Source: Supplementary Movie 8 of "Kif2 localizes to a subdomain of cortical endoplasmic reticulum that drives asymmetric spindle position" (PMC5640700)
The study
Early embryos of the ascidian Phallusia mammillata divide unequally at a posterior cortical structure, the centrosome-attracting body (CAB). The authors ask how the CAB influences microtubules and spindle position, and study Kif2, a microtubule depolymerase.

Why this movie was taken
To follow Kif2 over time against a reference protein. Eggs were injected with mRNAs for Kif2::Tom (red) and Plk1::Ven (green), then fertilised. Plk1::Ven labels the CAB and also serves as a cell-cycle marker: nucleus in interphase, chromosomes until metaphase, spindle midzone at anaphase. Live confocal 4D series, 8-16 cell stage, vegetal view, posterior at the bottom. Panels: top left Plk1::Ven, Z plane 1; top right Kif2::Tom, Z plane 1; bottom left Plk1::Ven, Z plane 2; bottom right overlay, Z plane 1. Arrows mark the CAB. The printed clock (taken as min:s) runs 00:00 to 14:08 over 17 selected frames, so spacing may be uneven. No scale bar is visible in the first and last frames.

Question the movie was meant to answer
How does Kif2::Tom signal at the CAB behave through the cell cycle, compared with Plk1::Ven?

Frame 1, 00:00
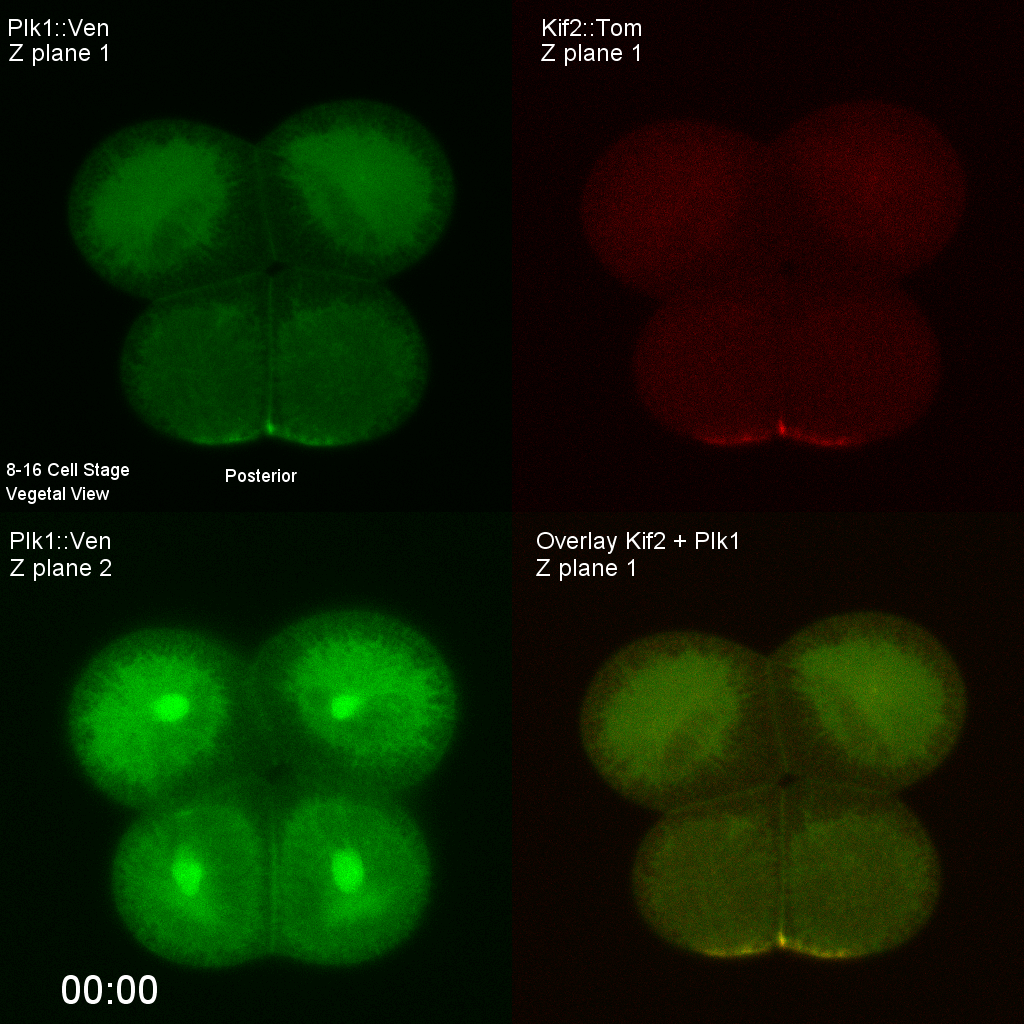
This is an eight-cell ascidian embryo seen from the vegetal side, with two anterior cells (A4.1) and two smaller-looking posterior cells (B4.1). Each B4.1 cell carries a centrosome-attracting body (CAB), a cortical domain rich in endoplasmic reticulum and maternal RNAs. From earlier work, the CAB draws one spindle pole toward it, so that B4.1 divides unequally and the small posterior daughter inherits the CAB. Kif2 removes tubulin from microtubule ends. If it is concentrated at the CAB, it could shorten microtubules that reach this cortex and so help bring the pole closer. The movie asks whether Kif2 stays there throughout the cycle, using Plk1 as the reference.

The cells appear to be in interphase, because Plk1::Ven is concentrated in one compact body per cell in the deeper plane, as expected for nuclei. The B4.1 nuclei are elongated and taper toward the posterior, perhaps because they are already being pulled toward the CAB, though one frame cannot show that. Kif2::Tom is already enriched at the posterior cortex of both B4.1 cells, strongest where they meet at the midline, and is otherwise faint and diffuse. Plk1::Ven marks the same strip, so Kif2 occupies the CAB before any spindle is evident.

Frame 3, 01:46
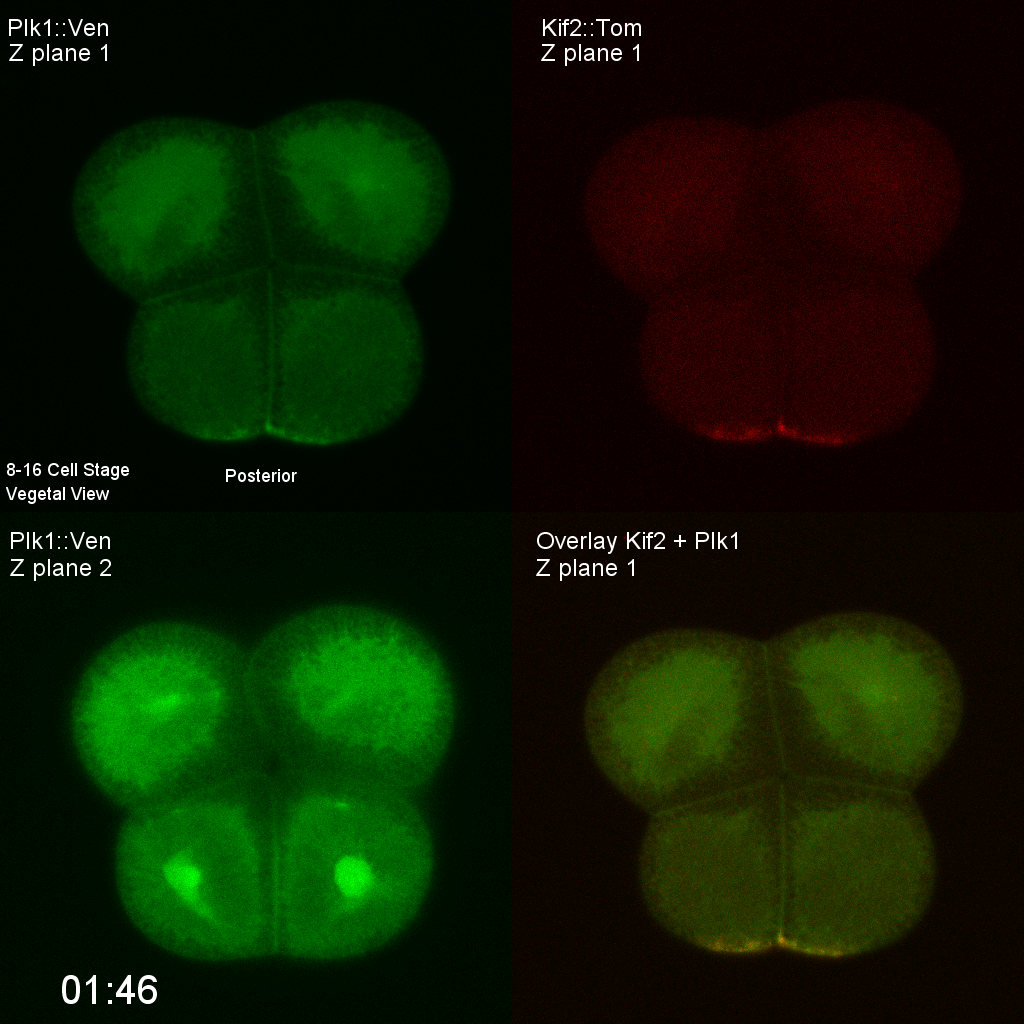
The B4.1 cells are still before nuclear envelope breakdown, since Plk1::Ven stays in a compact nucleus in each, and one cell shows a Plk1 streak on the side of its nucleus that faces the CAB. The streak runs obliquely toward the posterior midline and becomes narrower and more distinct over the interval, but it ends short of the CAB, so a continuous tether is not shown. It could be a microtubule bundle or an aligned microtubule-ER array from the centrosome nearest the CAB, a connection described in other ascidians, but no tubulin is labelled here. In the sister B4.1 cell the nucleus has become round and its posterior streak faint, so the earlier idea that tapering reflects pulling holds, at best, for one cell.

Kif2::Tom remains at both CABs alongside Plk1::Ven, slightly dimmer at the midline peak, so there is no clear release yet. In the A4.1 cells nuclear Plk1 shrinks to faint streaks; this could be earlier mitotic entry, or these nuclei leaving the focal plane.

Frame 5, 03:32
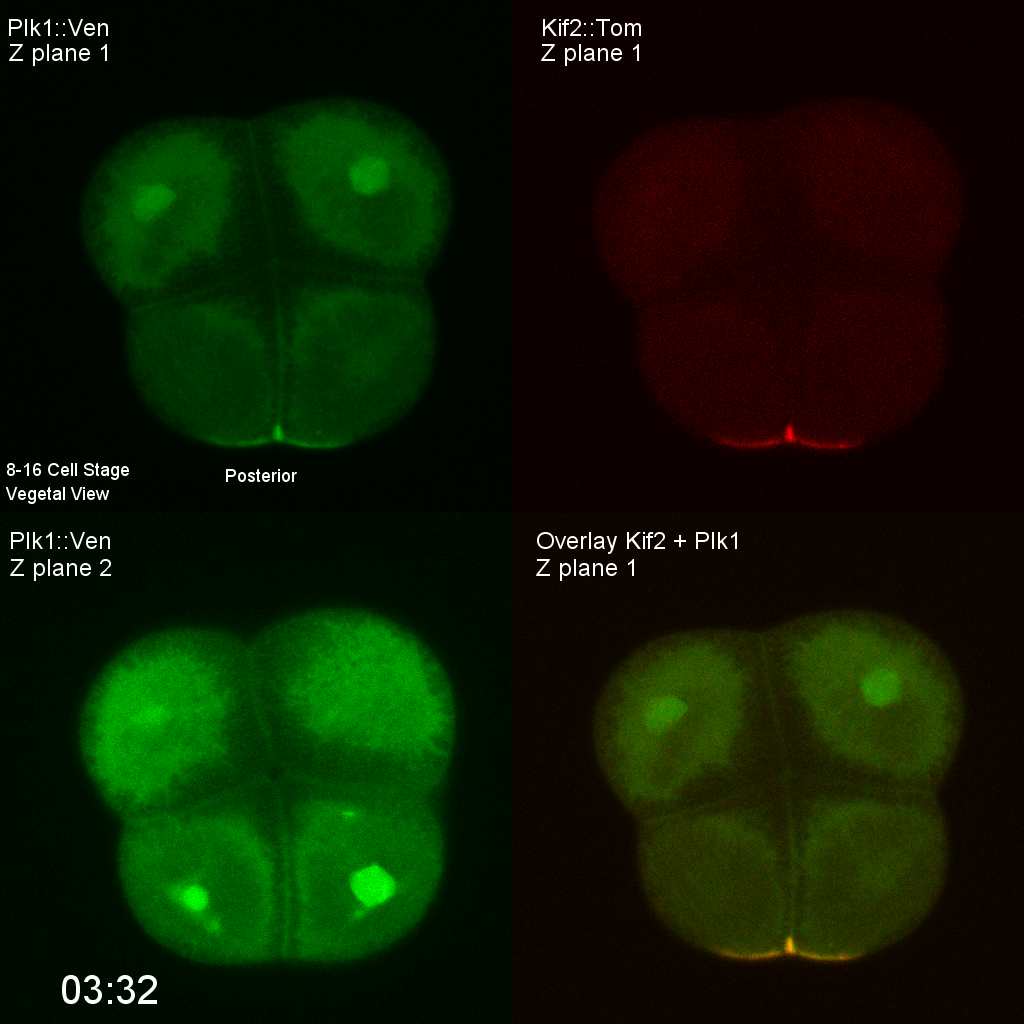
All four cells still look to be in interphase or early prophase, and both CABs keep their Kif2. The A4.1 cells settle a point left open: compact, intact-looking Plk1::Ven nuclei now appear in the shallower plane, so their earlier fading was a change of depth rather than mitotic entry.

In the B4.1 cell with the streak, the nucleus has become a smaller compact body slightly nearer the posterior cortex, and the long Plk1 streak has shortened to a stub ending in a spot. This fits a microtubule link shortening as it draws the nucleus toward the CAB, but part of the link may have left the plane. The sister nucleus is larger and angular, with only a short posterior stub and no clear approach.

Kif2::Tom changes from patchy to a smoother cortical line with a brighter midline peak, so the earlier dimming was not the start of release. Plk1::Ven sharpens alongside it, which could mean the CABs are compacting or simply lie better in focus.

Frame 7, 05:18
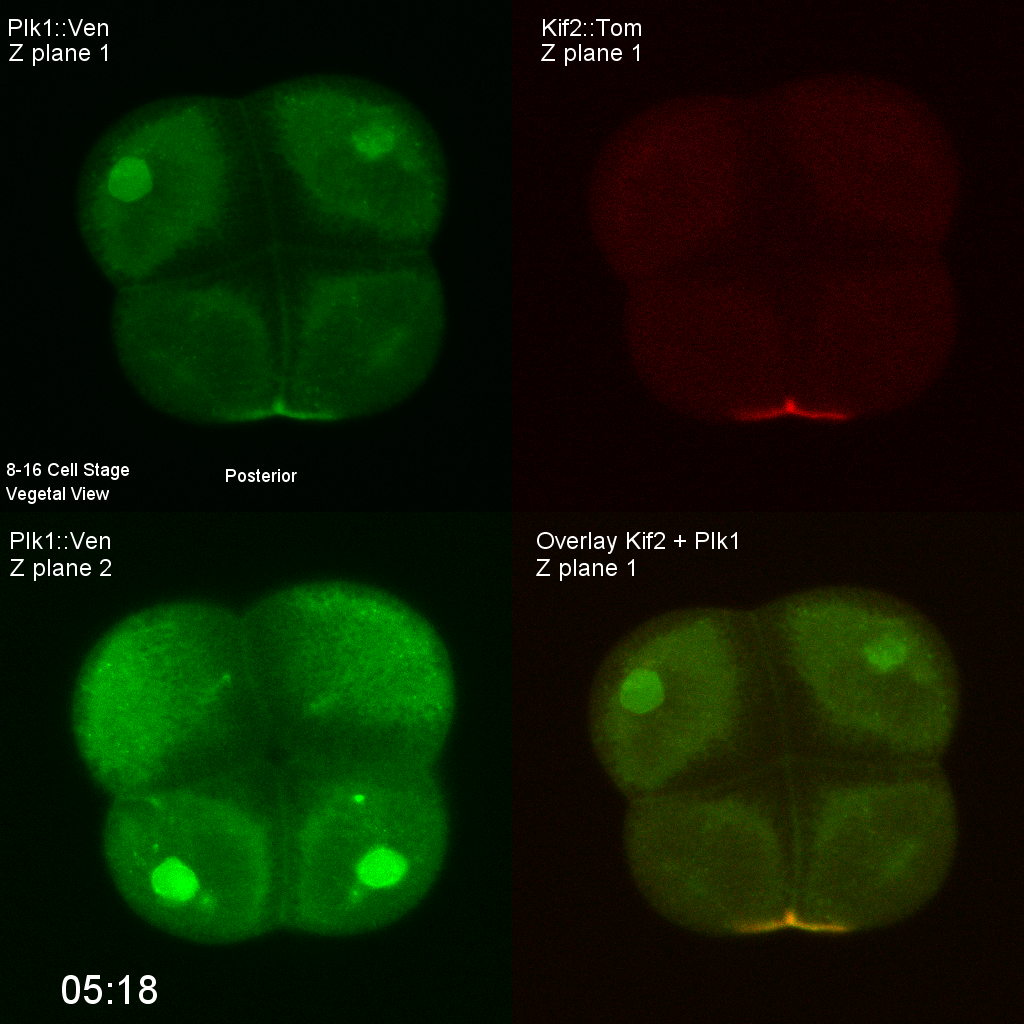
The B4.1 cells remain before nuclear envelope breakdown, and their two nuclei now look alike: Plk1::Ven fills a large, compact nucleus in each, with no condensed chromosomes or spindle evident. The nucleus that seemed to shrink at 03:32 has regained its sister's size, so it was probably sectioned off-centre then, and the apparent shortening of its link is weak evidence for pulling. Neither nucleus moves toward the midline CAB over this interval.

Both B4.1 cells keep a small Plk1 spot beside the nucleus on its CAB-facing side, perhaps the centrosome nearest the CAB, though no centrosome marker confirms that. It is not the only such structure. A Plk1 spot lies at the anterior edge of each B4.1 cell, in one cell about twice as bright as the CAB-facing spot, and the A4.1 cells, which have no CAB, gain Plk1 streaks toward the midline, one tipped by a spot. These are probably midbody remnants of the previous division, since Plk1 is enriched at midbodies elsewhere (PMC7113694). A Plk1 streak or spot is therefore not, by itself, evidence of a CAB link.

Kif2::Tom stays concentrated with Plk1 at both CABs. Its peak dims and recovers within the interval, so there is no sustained loss. One A4.1 nucleus turns fainter and mottled in the shallower plane, either from early chromatin condensation or from shifting out of focus.

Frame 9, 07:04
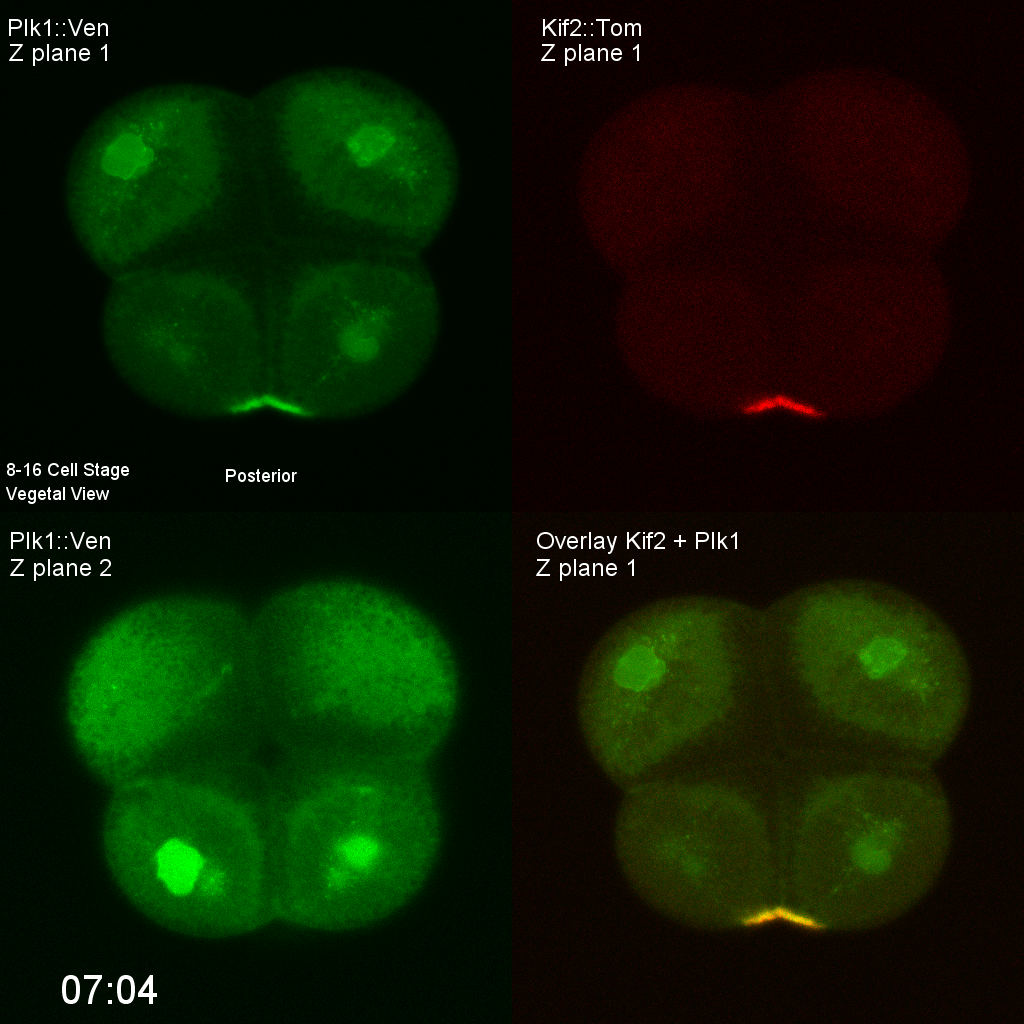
The embryo is probably in prophase, with centrosomes building asters around nuclei that have not yet broken down. In both A4.1 cells, Plk1::Ven puncta now gather around the nucleus and its outline turns angular, as if growing microtubules were pressing on it. The B4.1 nuclei still hold Plk1 too, one of them now irregular in shape. The spot on each CAB-facing side has spread into a granular cloud, which strengthens the guess that it was a centrosome. In one B4.1 cell, shallower puncta lie on the nucleus's anterior side and a faint thread runs toward the CAB, perhaps microtubules; a shift in depth helps reveal these. The mottled A4.1 nucleus is distinct again, so that was probably focus.

At the CAB, Kif2::Tom persists and brightens while its strip shortens progressively into a thicker V that bends inward at the midline. Plk1 follows the same shape, suggesting that the whole CAB is compacting, although the depth shift may exaggerate this. Kif2 therefore remains through apparent mitotic entry, with no sign of release.

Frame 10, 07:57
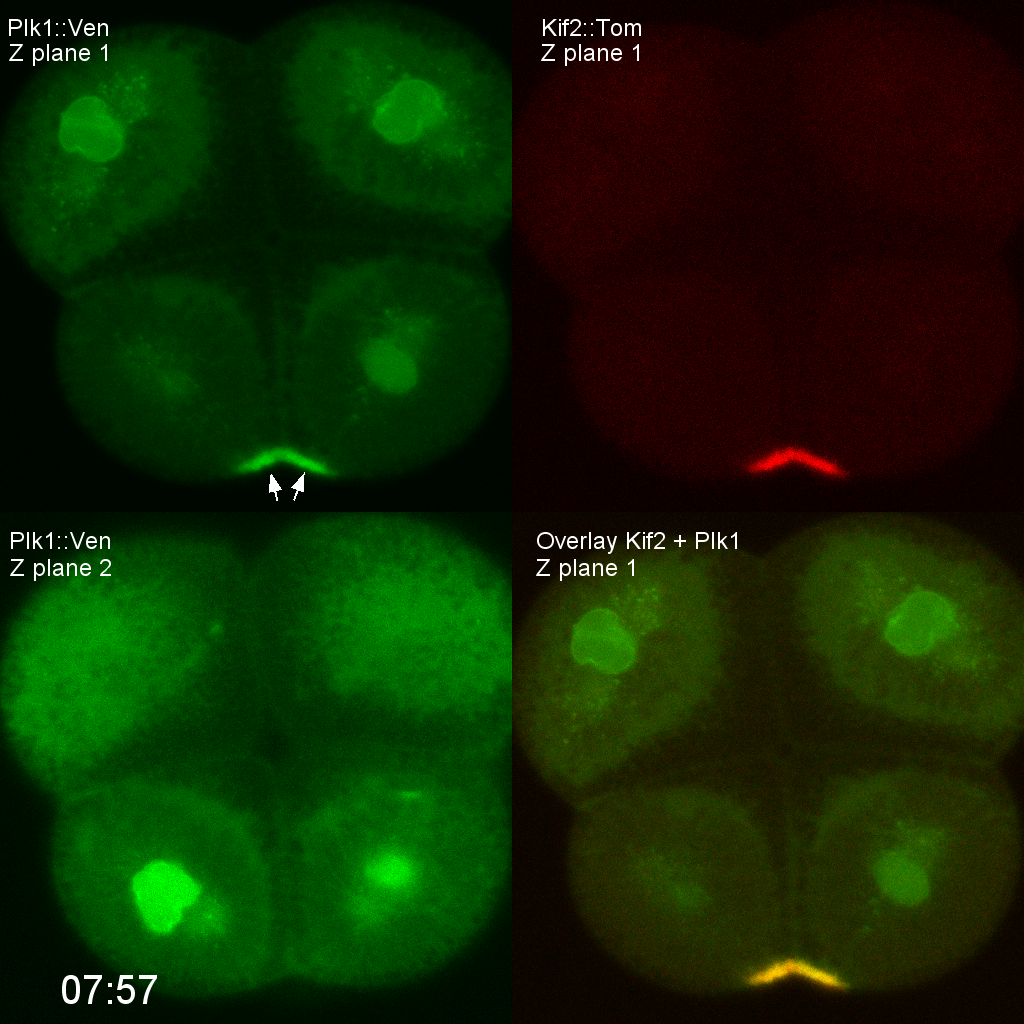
The embryo is still in late prophase, with two asters now apparently pressing on each A4.1 nucleus from opposite sides. Plk1::Ven puncta form two separate clouds flanking each of these nuclei, and the nuclei have become notched and two-lobed, with a brighter Plk1 rim. The rim suggests that the envelope is still intact; in other animals Plk1 gathers at nuclear pores shortly before breakdown, so that may be under way here.

In the B4.1 cell with the more irregular nucleus, the CAB-facing cloud sits in a notch of the nucleus around a brighter spot, as expected for a centrosome with its aster. Its sister keeps an anterior cloud and faint puncta leading toward the CAB. The view has been magnified, so the embryo has not grown, and once this is allowed for neither B4.1 nucleus has moved closer to the CAB.

Kif2::Tom remains bright with Plk1 at both CABs (arrows). Relative to the cells the strip is slightly shorter, weakly supporting continued compaction.

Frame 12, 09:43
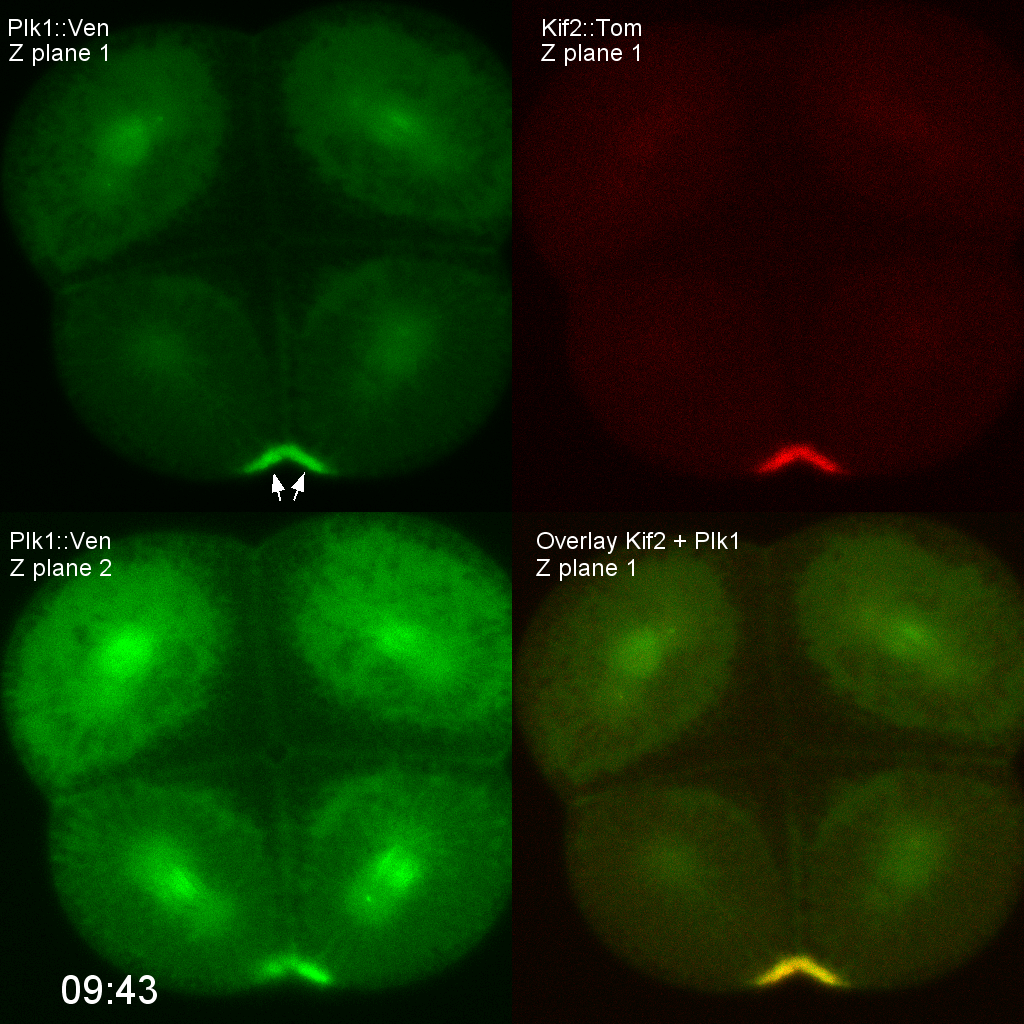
All four cells have entered mitosis and are probably in prometaphase, and Kif2 begins to leave the CABs as the nuclear envelopes break down. The B4.1 nuclei lose their sharp borders first, by 08:50, while one A4.1 nucleus is still compact, and the A4.1 cells then follow. As each envelope breaks down, nuclear Plk1::Ven spills into the cytoplasm, leaving a smaller bright core, probably condensed chromosomes, within an elongated haze that marks the forming spindle. The rapid loss supports the earlier reading that the nuclear rim preceded breakdown.

In both B4.1 cells the haze points obliquely toward the midline CAB, and in one a bright spot sits on the CAB-facing side of the chromosomes. This strengthens its identification as a centrosome, now a spindle pole. The spindles are therefore aimed at the CAB as they form, but their chromosomes have not moved closer to it.

Kif2::Tom is still bright at both CABs, but its total there falls by roughly a fifth over the interval while Plk1 stays level and sharp. The Kif2 peak was saturated at the start, so the real loss is probably larger. The strip is slightly shorter again. A faint Kif2 haze also appears over the spindle regions, clearest in the A4.1 cells, perhaps a small spindle-bound pool.

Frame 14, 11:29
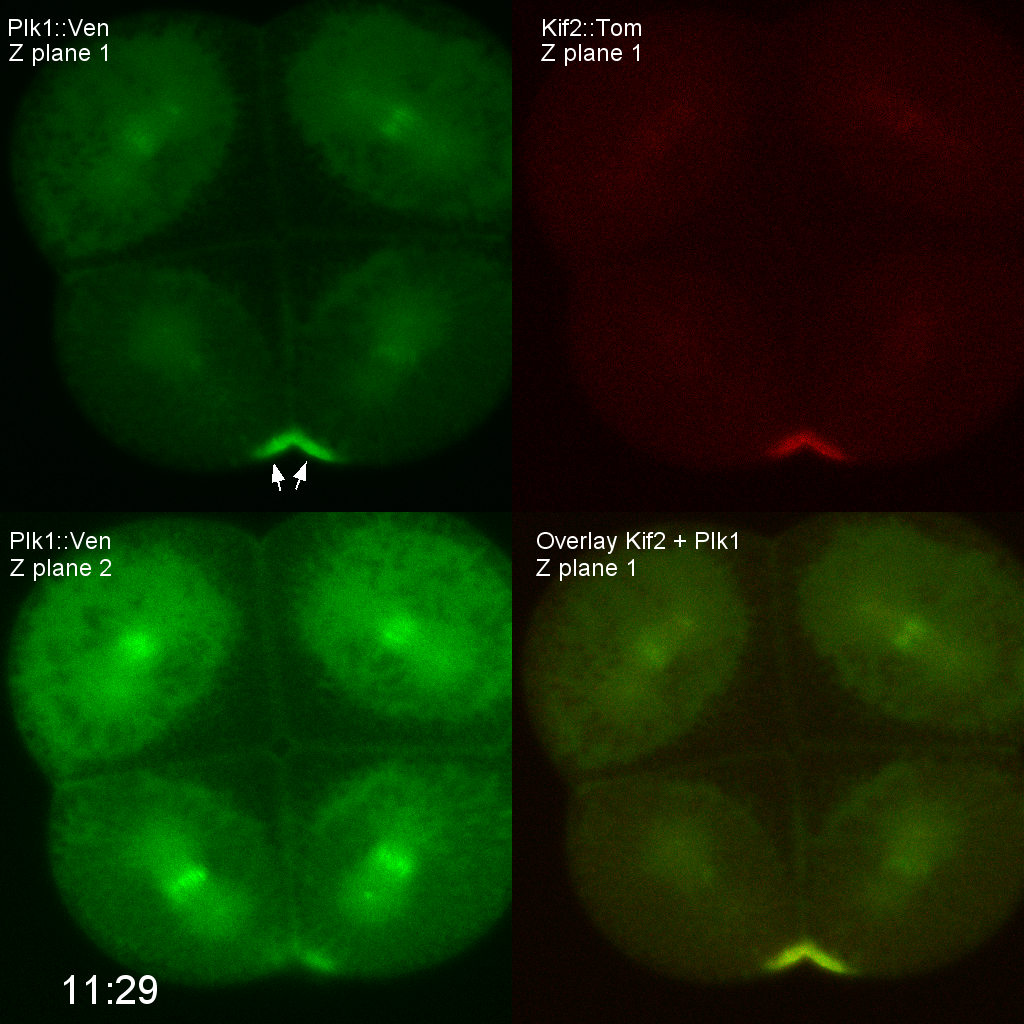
The embryo is now at metaphase or just entering anaphase, and Kif2 is leaving the CABs quickly while Plk1 mostly stays. Kif2::Tom at the CAB drops steadily at each step and about halves over the interval, to roughly two fifths of its level before nuclear envelope breakdown. Plk1::Ven in the same strip falls by only about a seventh, and the overlay shifts toward Plk1. Cytoplasmic Kif2 barely changes and the faint Kif2 haze over the spindles becomes slightly clearer, so focus or bleaching alone is unlikely. This continues the decline that began at breakdown, unlike the brief dimming at 04:25. Probably Kif2 detaches from the CAB as mitotic kinase activity rises, but the movie does not report the cause.

In one B4.1 cell, Plk1 first resolves into short parallel streaks along the spindle axis and then tightens into a narrow bar across it, either an aligned metaphase plate or an early anaphase midzone. The other cells still show only compact or paired Plk1 patches, so they could be slightly less advanced.

Both B4.1 spindles point toward the CAB and now begin to approach it. The Plk1 mark at the spindle's middle comes nearer by a little under a tenth of its earlier distance in both cells, although that mark may be changing from chromosomes to midzone.

